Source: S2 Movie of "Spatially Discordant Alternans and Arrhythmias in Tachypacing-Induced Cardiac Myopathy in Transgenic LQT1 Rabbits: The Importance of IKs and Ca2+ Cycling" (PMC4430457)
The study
The authors use rapid ventricular pacing for three weeks to induce heart failure in transgenic LQT1 rabbits, which lack the slow repolarizing potassium current IKs, and in littermate controls. They then study alternans (beat-to-beat alternation) and arrhythmia in isolated perfused hearts by optical mapping.

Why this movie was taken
It shows a tachypaced LQT1 heart after 2 µM ryanodine, used to abolish calcium transients, during a repeat of the ramp pacing protocol. Blebbistatin reduces motion. Left panel ("Vm"): membrane voltage from the dye PGH1, in green; the colour scale direction is not stated. Right panel ("Vm Nodal Line"): a computed map of how much the voltage signal differs between one pacing cycle and the next; brighter means more alternation, dark means none, and nodal lines appear dark. Methods give 1000 frames per second and a 2 × 2 cm field; the movie's playback rate, pacing cycle length, heart orientation and pacing site are not given. No clock or scale bar is stated.

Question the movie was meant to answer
With ryanodine present, what spatial pattern of voltage alternation is there, if any, and how does it behave over successive beats relative to the voltage activity?

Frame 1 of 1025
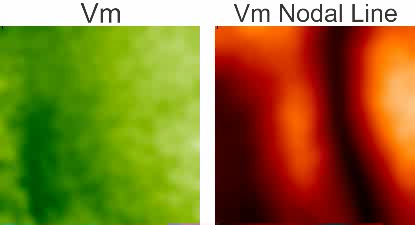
The ventricular muscle of a tachypaced LQT1 rabbit heart is a sheet of myocytes coupled by gap junctions. Sodium current carries each paced wave from cell to cell, L-type calcium current sustains the plateau, and potassium currents repolarize the membrane. These hearts lack IKs, so repolarization depends more on IKr and IK1. At fast rates, action potentials can alternate long and short for two broad reasons: the sarcoplasmic reticulum releases calcium unevenly from beat to beat and drives the membrane, or membrane currents recover incompletely between beats. Ryanodine is used here to abolish calcium transients, so the ramp tests whether voltage alternates without that cycling.

The tissue is already out of electrical uniformity: PGH1 signal grades across the field, so cells on opposite sides are at different phases of the action potential, though one frame cannot say which side is depolarized. Voltage alternation is present too. Two strongly alternating territories flank a narrow, continuous band with almost none, the form expected of a nodal line between regions alternating in opposite phase (spatially discordant alternans). The map appears to show size rather than sign, so opposite phase is an inference. A second quiet territory, beyond the weaker region, is broader and may simply alternate little.

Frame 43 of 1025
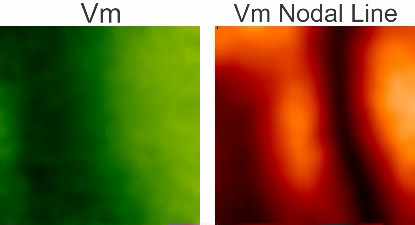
The myocytes appear to be repolarizing in sequence. PGH1 signal falls first in cells near one edge of the field, then along a broad strip parallel to that edge, and the low-signal zone widens across the tissue toward the strongly alternating territory, where the signal has dropped only slightly. This slow fall with a diffuse border suits potassium currents (IKr and IK1, without IKs) returning cells to rest, whereas a sodium-driven upstroke should be abrupt and sharp-edged. Low signal therefore probably means repolarized, though the scale is unstated.

Alternation keeps its layout while voltage changes, so the nodal band is not a travelling wavefront. The weaker territory strengthens slightly and the stronger one eases, a small evening-out. The band runs roughly across the direction of repolarization spread, as expected if discordance arises from beat-to-beat changes in conduction and recovery time along the wave's path. That could operate without calcium cycling, but this movie does not test it directly.

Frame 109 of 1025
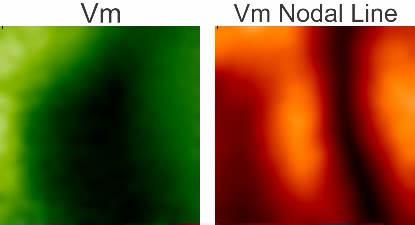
The next paced action potential has begun before the last one has finished. Repolarization continued away from the early-recovering edge until only cells at the opposite side, in the strongly alternating territory, kept PGH1 signal. Then cells at the early-recovering edge, first weakly, rose steeply to high signal, leading in one corner. This rise is far quicker than the preceding fall, as expected of a sodium-driven upstroke, which supports high signal as depolarized and suggests a pacing site near or beyond that edge.

The far cells still hold intermediate voltage, so the new wave is following a recovering tail. If it reaches them early, incompletely recovered sodium and L-type calcium channels could slow conduction and shorten the next action potential, then lengthen the following rest: a calcium-cycling-independent route to alternans.

The nodal band stays essentially in place while the far territory's alternation eases further. The wave has not yet reached the band, so its effect there cannot be judged.

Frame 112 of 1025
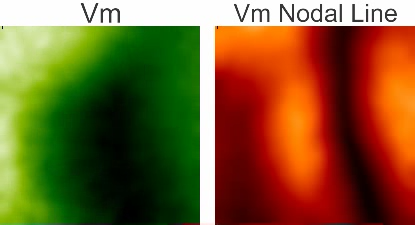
The paced action potential is now spreading from cell to cell across the tissue. Myocytes at the early-recovering edge have climbed close to peak PGH1 signal, and their neighbours are rising in turn, with the leading corner still ahead, so the front runs obliquely. Sodium current in newly excited cells probably charges the next cells through gap junctions. The front looks broad, but optical averaging through the wall blurs it, so its width does not show slow conduction.

The wave is consuming the strip of recovered tissue ahead of it. Far cells continue to lose signal slowly, still finishing the previous beat. On the leading-corner side, rising signal now meets that tail near one end of the nodal band, leaving little fully recovered muscle between them; elsewhere the strip remains at rest.

Alternation hardly changes as the wave's foot reaches that end, further evidence that the band marks a multi-beat pattern rather than the front itself.

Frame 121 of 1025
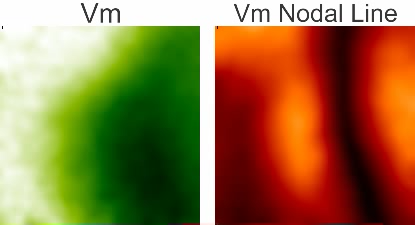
The paced wave keeps conducting into recovered muscle without visible block or slowing. The half-risen front moves about 5-6 mm across the middle of the field in nine frames, while cells behind it reach near-maximal PGH1 signal and hold it, as expected when L-type calcium current takes over from sodium current to sustain the plateau. If movie frames equal camera frames, that is roughly 0.6 m/s, plausible for ventricle, but the playback rate is not given.

The recovered strip is being squeezed from both sides. Its near side rises at the foot of the wave, while cells on the far side away from the leading corner are still repolarizing, so the lowest signal shifts toward the nodal band. On the leading-corner side, the far cells still hold intermediate signal and will probably receive the wave with less recovery.

Through the middle the front is entering the nearer alternating territory, with the nodal band still ahead of it. At the leading-corner end the upstroke has already crossed the band, yet the alternation map barely changes there.

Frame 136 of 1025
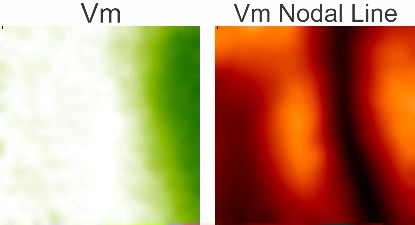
The paced wave has now crossed the nodal band, and its conduction is uneven. On the leading-corner side, where the previous action potential's tail still holds intermediate PGH1 signal, the half-risen front gains only 2-3 mm and then stalls. Elsewhere it crosses about 9-10 mm of more fully recovered muscle, catches up and overtakes, then slows in mid-field. The front thus loses its tilt and ends roughly parallel to the band, just inside the far alternating territory.

Stalling where repolarization is least complete fits sodium channels that have not fully recovered and so charge downstream cells weakly. Fibre direction or oblique viewing of curved muscle could also contribute. The far cells have stopped falling and begun to rise slightly, probably as the wave's foot arrives, without showing the deep recovery seen mid-field.

The alternation map is unchanged by this crossing. The band's alignment with the slowed front supports restitution-driven discordance, though comparing successive beats is needed.

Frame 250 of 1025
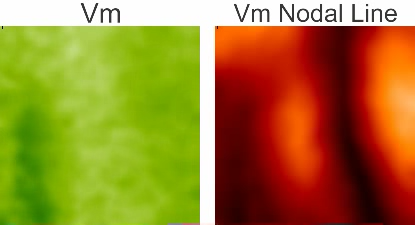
The wave finishes its crossing weakly and late. Away from the leading-corner side it runs to the far border, but beside the stalled front the small rise in a pocket of far cells dies away: their PGH1 signal sinks again for some 20 frames beside depolarized neighbours. That looks like current leaking in from the stalled wave without triggering an upstroke, so direct conduction probably fails there briefly. The pocket is then excited about 30-40 frames late, starting from its borders, including the leading-corner side, with its middle last, so the wave probably reaches it by a detour. All these far cells reach only about three-quarters to four-fifths of their range. Partly recovered sodium and calcium channels, following the long preceding tail, would explain both the failure and the weak response.

Repolarization is already under way, again deepest in the strip near the early-recovering edge. The far cells, although excited last, now hold less signal than mid-field cells, whereas on the previous beat they held signal longest. That long-then-short sequence is alternation, seen directly in the voltage.

The far territory's alternation strengthens while the nearer one eases, reversing the earlier evening-out. The nodal band stays put, and opposite phase across it remains likely but unproven.

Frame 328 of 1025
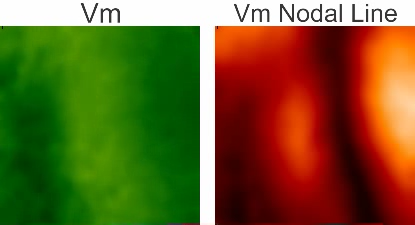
The order of repolarization has reversed from the previous beat. Far cells, excited last, lose PGH1 signal faster than their neighbours and are now nearly as low as the early-recovering strip, leaving a mid-field ridge of still partly depolarized muscle. Late activation with early recovery means a short action potential, whereas on the preceding beat these cells held signal longest. A likely cause is the brief rest left by that long beat: incompletely recovered L-type calcium current and residual potassium conductance would shorten the plateau even without IKs.

The ridge largely overlies the nearer alternating territory, and its far flank roughly follows the nodal band. Cells on the two sides have swapped which repolarizes later, strengthening the case for opposite phase, though per-cell durations would be needed to prove it.

The far territory's alternation grows further and the nearer one's eases, and the mapped band shifts slightly, by 0.3-0.8 mm, toward the early-recovering edge. The far cells should now rest longer before the next wave, favouring a longer response.

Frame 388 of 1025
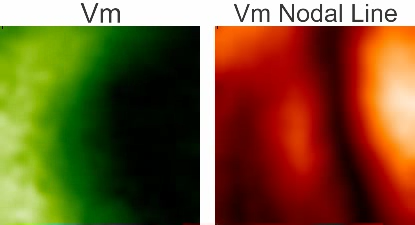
The ventricle finishes repolarizing and starts the next beat with the recovery gradient reversed. The far cells reach the lowest PGH1 signal first and stay there, while the mid-field ridge fades later and is still faintly depolarized when the paced action potential rises again from the early-recovering edge. The cells at that edge have climbed to between half and four-fifths of their range, consistent with sodium current, but less steeply than on the previous beat, as expected of cells that rested less. The front is bowed, with its two ends ahead of its middle. Successive upstrokes at this edge are roughly 270-275 frames apart, so the far cells alternate under apparently regular pacing.

Before the previous wave, the far cells still held intermediate signal; now they are fully recovered well before it arrives. Their sodium and L-type calcium channels have had longer to recover, so restitution predicts faster conduction and a longer action potential there. The front has not yet reached them to test this.

The far territory's alternation strengthens a little more and the nearer one's eases. The nodal band persists through full repolarization and a new upstroke, creeping about 0.3-0.4 mm further toward the entry edge.

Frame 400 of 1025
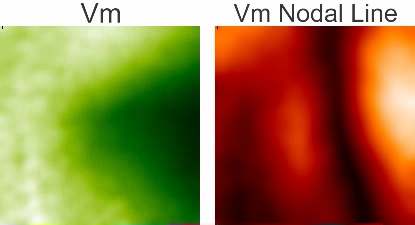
The paced wave now conducts very unevenly, splitting around a slow centre. The half-risen front runs at least 9 mm along the leading-corner flank and 6-8 mm along the other, but only about 4 mm through the middle, so its shallow bow becomes a wedge of low PGH1 signal pointing back toward the early-recovering edge. Per frame, the centre conducts at about half the speed of the previous beat over the same muscle. One flank reaches the far border and neither stalls, unlike the stall on the leading-corner side of the previous beat.

The slow centre lies over the nearer alternating territory, within the mid-field ridge that repolarized last. Its cells had the least rest, so incompletely recovered sodium channels probably charge their neighbours weakly, while better-rested far muscle on the flanks conducts fast. The slow site has thus moved with the late-recovering cells, supporting conduction restitution as a contributor to discordance. Fibre direction or activation arriving from deeper layers could also shape the wedge.

Far cells inside the wedge are only beginning to rise, so their predicted long response remains untested. The nodal band holds still as the faster flank crosses it.

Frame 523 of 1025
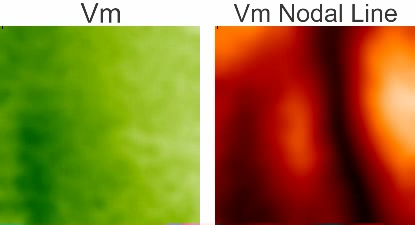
The well-rested far cells now give the long response that restitution predicted. The slow centre does not block: within about 10 frames the front fills the wedge of resting muscle, partly perhaps from its faster flanks. The far cells rise to maximal PGH1 signal, where the previous wave reached them late and weakly. Their longer rest probably let sodium and L-type calcium channels recover, giving a stronger upstroke and a sustained plateau. Near and mid-field cells do the opposite: after their long previous beat and shorter rest they peak at only about 85-90% of their previous level, so response strength alternates in opposite directions on the two sides.

Repolarization then deepens first in the strip near the early-recovering edge and spreads slowly outward, while the far cells hold signal longest. At a similar time after the previous upstroke, they held less than mid-field cells. The far territory has therefore gone long, short, long over three beats, a period-two alternation despite ryanodine, though calcium is not shown here to confirm that its transients are abolished.

The far territory's alternation eases slightly while the nearer one's strengthens a little, as during the earlier long far beat. The nodal band stays put, marking a stable boundary across these beats.

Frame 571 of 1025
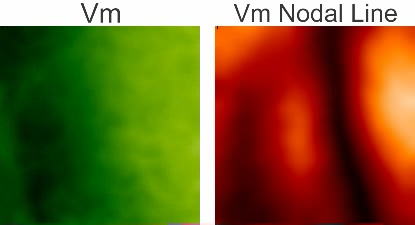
Repolarization now sweeps from the early-recovering edge and steepens the difference between early and late muscle. The strip near that edge and an adjoining corner fall close to their lowest PGH1 signal, and recovery widens gradually into mid-field. The far cells lose only a little and remain clearly depolarized. IKr and IK1 are probably returning the near cells to rest while the far cells stay on the long plateau that followed their longer rest.

The order is the reverse of the previous beat, when mid-field cells formed the last ridge. Now the repolarizing border passes through that same nearer alternating territory, leaving the far side late. It closely resembles the layout two beats earlier, about 530 frames ago, which strengthens the period-two reading and opposite phase across the band.

The alternation map is almost unchanged, and the border has not yet reached the nodal band. The far cells will probably get little rest before the next wave, favouring another weak response there.

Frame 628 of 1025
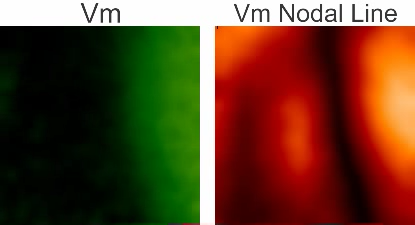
Repolarization runs almost to completion in the near and mid-field muscle while the far cells remain on the tail of their long action potential. The recovery border moves about 6-8 mm, roughly a fifth as fast per frame as the paced upstroke. That suits cells repolarizing on their own staggered schedules, probably through IKr and IK1 with gap-junctional smoothing, rather than a regenerative wave. Far cells have dropped to intermediate PGH1 signal but are not at rest.

The border now lies along the nodal band, sharing its slant, with recovered muscle on one side and late muscle on the other. The two sides have changed in opposite directions from the previous beat: timed at 40% of the range, action potentials in the nearer territory shortened from about 230 to 160 frames, while those of the far cells lengthened from at most about 180 to more than 220. The voltage itself therefore shows opposite phase, with the crossover about a millimetre or less from most of the band.

A faint rise at the early-recovering edge, about one cycle after the last upstroke, may be the next beat starting. If so, it will meet well-rested mid-field cells and poorly rested far cells. Far alternation eases slightly; the band barely moves.

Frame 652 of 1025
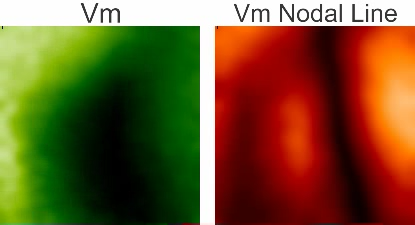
The faint rise was indeed the next paced beat, and it finds the ventricle in nearly the state it was in two beats ago. Cells along the early-recovering edge rise almost together, strongest first in the leading-corner half, and reach about three-quarters of their range within about 25 frames. The front then runs several millimetres ahead on the leading-corner side and becomes oblique, unlike the previous upstroke, which led at both ends. Well-rested near cells probably supply ample sodium current here.

The far cells are still slowly losing signal from their long action potential, so the fully recovered muscle shrinks to a wedge, closing first on the leading-corner side, where the wave's foot meets that tail. Return of this layout after two cycles supports period-two alternation, now including the shape of the excitation front.

The alternation map barely changes and the nodal band stays put ahead of the main upstroke. If restitution governs the far cells, another stall and weak response should follow; neither is visible yet.

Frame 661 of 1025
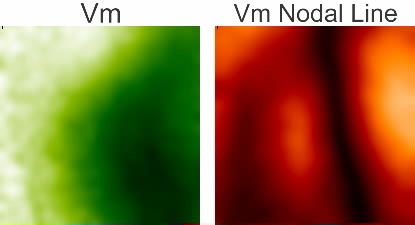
The paced wave conducts into the well-rested near and mid-field muscle without slowing, as it did two beats ago. Its half-risen front advances about 5 mm in nine frames through the middle, close to the step on that beat, whereas the intervening beat had a slow centre here. Near cells meanwhile climb to near-maximal PGH1 signal. Mid-field cells probably had time to recover their sodium channels, so conduction now appears to alternate along with repolarization.

The remaining rested muscle is closing: its near side rises at the wave's foot, and the lowest signal shifts to cells around the nodal band, away from the leading corner, where far cells are still slowly repolarizing.

On the leading-corner side the upstroke has crossed one end of the band and is entering muscle still on the previous beat's tail. It keeps moving, so the predicted stall is not yet visible. The alternation map and band do not change with this crossing.

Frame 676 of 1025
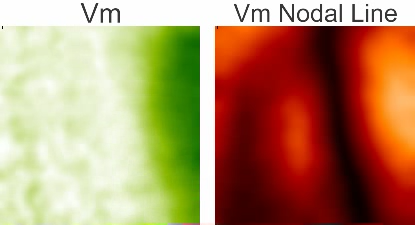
The predicted slowing has arrived, in the same place as two beats ago. On the leading-corner side, where far cells were still on the tail of their long action potential, the half-risen front creeps 2-3 mm and then nearly stops. Elsewhere it crosses about 10 mm of better-rested muscle, faster than the step before, fills the wedge, then slows in the middle once past the nodal band. The front ends almost straight, just inside the far territory and roughly parallel to the band.

Such slowing, seen when these cells are poorly rested but not on the intervening beat, points to incompletely recovered sodium channels charging their neighbours weakly. Fixed fibre direction or curvature alone would not alternate. Conduction, like repolarization, thus repeats every two cycles despite ryanodine.

Far cells on the leading-corner side rise only slightly, probably at the wave's foot, so their weak response is not yet shown. The alternation map is unchanged by the crossing.

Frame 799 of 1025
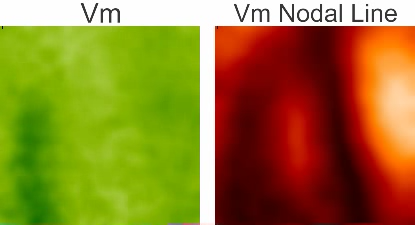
The predicted weak far response now appears. Away from the leading corner, the slowed wave reaches the far border within about 20 frames, while in a pocket of far cells beside the stall the small rise at the wave's foot fades and signal sinks again, as two beats ago, so direct conduction probably fails there briefly once more. That pocket then shrinks from its sides, its middle rising last, so excitation probably closes in around the slow muscle rather than only pushing through it. These cells peak at only about three-quarters to four-fifths of their range, as two beats ago, consistent with sodium and L-type calcium channels given too little rest.

All the muscle then repolarizes slowly. The strip near the early-recovering edge leads, and far cells, though excited last, already hold less signal than the mid-field cells, where the late ridge formed on the matching beat. Far cells have therefore gone long, short, long, short despite ryanodine, strong support for period-two alternans that membrane restitution could sustain.

Far alternation strengthens and the nearer territory's eases, again as on a short far beat. The mapped band shifts toward the entry edge by up to about 0.6 mm, mostly at its leading-corner end.

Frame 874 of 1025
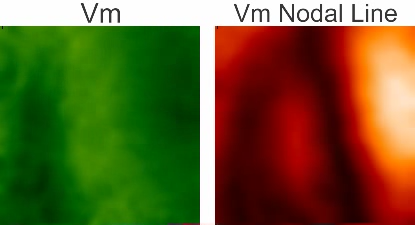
The ventricle again repolarizes from two sides, leaving a late mid-field ridge much like the one two beats ago. The strip near the early-recovering edge deepens and widens. Across the field, the far cells that were excited last and most weakly lose PGH1 signal first, then recovery spreads through their neighbours. Far signal drifts down at first and then drops faster, ending at least as low as the near strip. This suits a weakened L-type calcium current ending the plateau early, with IKr and then IK1 completing repolarization without IKs.

The ridge lies over the nearer alternating territory, and its far flank slants with the nodal band. On the previous beat the late muscle was on the band's other side, so this repeat further supports opposite phase across it.

Far alternation strengthens slightly and the nearer territory's eases. The mapped band now moves visibly toward the entry edge, about 1 mm at its leading-corner end and about 0.5 mm elsewhere, while the voltage ridge sits where it did two beats ago. Far cells should now rest longer than ridge cells, favouring another slow centre and a long far response next beat.

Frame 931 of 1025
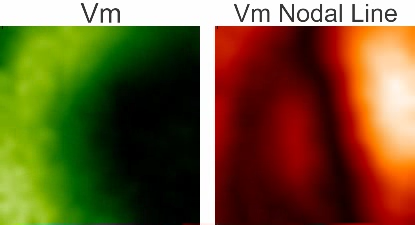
The ventricle completes its recovery and starts another beat with far cells best rested, as it did two beats ago. Far cells reach their lowest PGH1 signal first and stay there, while the mid-field ridge fades more slowly, probably through IKr and IK1. A faint remnant still marks the ridge when cells at the early-recovering edge begin the next paced upstroke, about 275 frames after the last. They have reached only about one-third to three-quarters of their range and climb more slowly than on the previous beat, probably because these near cells, after a long action potential, started with fewer recovered sodium channels.

The completed beats show opposite phase directly: action potentials in the nearer territory lasted about 230, 160 and 220 frames, those of far cells about 180, 230 and 180. The front bows again: one flank runs roughly 4-6 mm ahead of the middle, and the other leads only slightly. The lagging centre faces the ridge cells, whose rest was shortest. This is the early form of the slow centre I expected. The wave has not entered far muscle, so the long response there remains untested.

Far alternation strengthens slightly and the nearer territory's eases. The mapped band creeps another 0.3-0.6 mm toward the entry edge, opposite to the new front's direction, so it does not follow the front.

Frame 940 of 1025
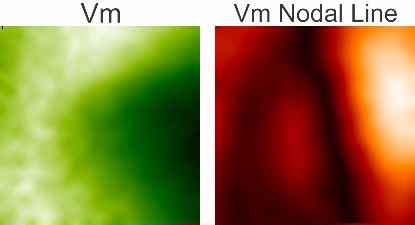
The slow centre I expected has developed: the paced wave again runs quickly along both flanks and lags through the middle. One flank's half-risen front gains at least 8 mm and reaches the far border, and the other gains roughly 6-7 mm, while the centre manages only about 4 mm. The bow thus sharpens into a wedge of unexcited muscle pointing back toward the early-recovering edge, as two beats ago, though the centre is less slow per frame than it was then. Its tip lies over the nearer alternating territory, where the ridge cells had the shortest rest.

The upstroke is also more gradual in space through the centre than along the faster flank. That suits incompletely recovered sodium channels charging neighbours weakly, though activation from deeper layers could blur it. Because the intervening beat crossed here without slowing, fixed fibre direction alone cannot explain the wedge; conduction alternates too.

Far cells inside the wedge show only the wave's foot, so their long response is still untested. The alternation map and nodal band stay unchanged as the faster flank crosses the band.

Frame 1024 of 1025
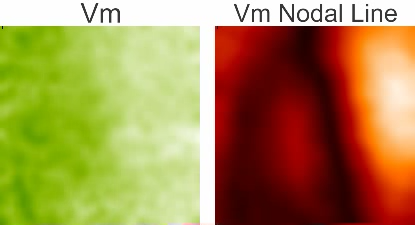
The well-rested far cells again respond strongly, as they did two beats ago. The slow centre does not block: the front fills the wedge of resting muscle within about 10 frames, closing from its faster flanks as well as its tip, and far cells are near-maximal within about 20. The previous wave left them at three-quarters to four-fifths of that level, probably because shorter rest had left sodium and L-type calcium channels less recovered. Near cells do the reverse, peaking at only about 85-90% of their range this time.

Near cells and then those of the nearer alternating territory begin repolarizing slowly, while far cells hold signal longest. The movie ends before far cells repolarize, so this long beat is incomplete, but it extends the sequence to long, short, long, short, long.

Far alternation eases very slightly and the nodal band holds still. Voltage thus alternates every two beats despite ryanodine, with near and far muscle in opposite phase: spatially discordant alternans. That favours membrane and conduction restitution over calcium cycling, although calcium is not shown here.

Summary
The ventricular myocytes form a gap-junction-coupled sheet. Sodium current probably carries each paced wave, L-type calcium current holds the plateau, and IKr and IK1 repolarize without IKs. Times are frame numbers, because playback rate is unstated. Paced waves enter from the early-recovering edge about every 270-276 frames (around 102, 373, 643 and 919), with no sign of the cycle shortening. Far cells start on a long action potential (1-109). The next wave stalls on reaching them (136); in one pocket the wave's foot dies away before late excitation arrives, and the far response is weak and ends early (250-328). Better rested, they respond long (523-628), then weakly again (676-874), then strongly (1024, incomplete). Near and mid-field muscle does the reverse, and conduction alternates too. A nodal band separates two alternating territories throughout. On the map it barely moves as waves cross it, but shifts toward the entry edge during recovery from the short far beats (250-388, 799-931). The map's far alternation also rises and falls with each beat, and its nearer territory fades overall.

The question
Voltage still alternates with ryanodine present, and the pattern is spatially discordant. Two territories flank a continuous, slanted nodal band (1, 136, 523, 676, 1024). Waves cross it without dragging it along (136, 676), so it reflects differences between beats. Timed at 40% of the range, action potentials in the nearer territory last about 230, 160 and 220 frames on three successive beats, while those of far cells last about 180, 230 and 180. The beat-to-beat change therefore has opposite sign on the two sides and flips every beat; its crossover is slanted like the band and, for most of the movie, lies within about 1-2 mm of it. The movie answers pattern and behaviour clearly, including opposite phase, although the map itself lacks sign. It cannot confirm abolished calcium transients or prove the mechanism.

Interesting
1. The mapped band drifts roughly 2-4 mm toward the entry edge (136 against 1024), but the voltage crossover does not: where repolarization time stops alternating stays within about 0.3 mm over three pairs of beats, and the change in duration also stays about the same size. In models, conduction restitution moves nodal lines toward the pacing site as pacing quickens, yet many real nodal lines are stationary (PMC3630331). The map's drift is certain; that the tissue's own boundary moved is doubtful, since the way the map combines cycles could shift it. Track signed duration differences at constant cycle length.

2. Conduction geometry alternates: far stalling on one beat (136, 676), a slow mid-field centre on the next (400, 940), at about half the normal speed per frame at 400 and less marked at 940. Incompletely recovered sodium channels could explain both, and the brief failure in the far pocket suggests that block may be near at faster rates. The pattern is clear, the mechanism moderately likely. Map local conduction velocity against preceding diastolic interval, then partly block sodium current.

3. A second quiet strip lies between the nearer territory and the entry edge, with weak alternation beyond it (523, 1024). Durations there alternate in the same phase as the nearer territory, only less (about 175, 145 and 180 frames at its quietest), so it is probably low-amplitude alternation rather than a second nodal line. Confidence is moderate; more beats would test it.

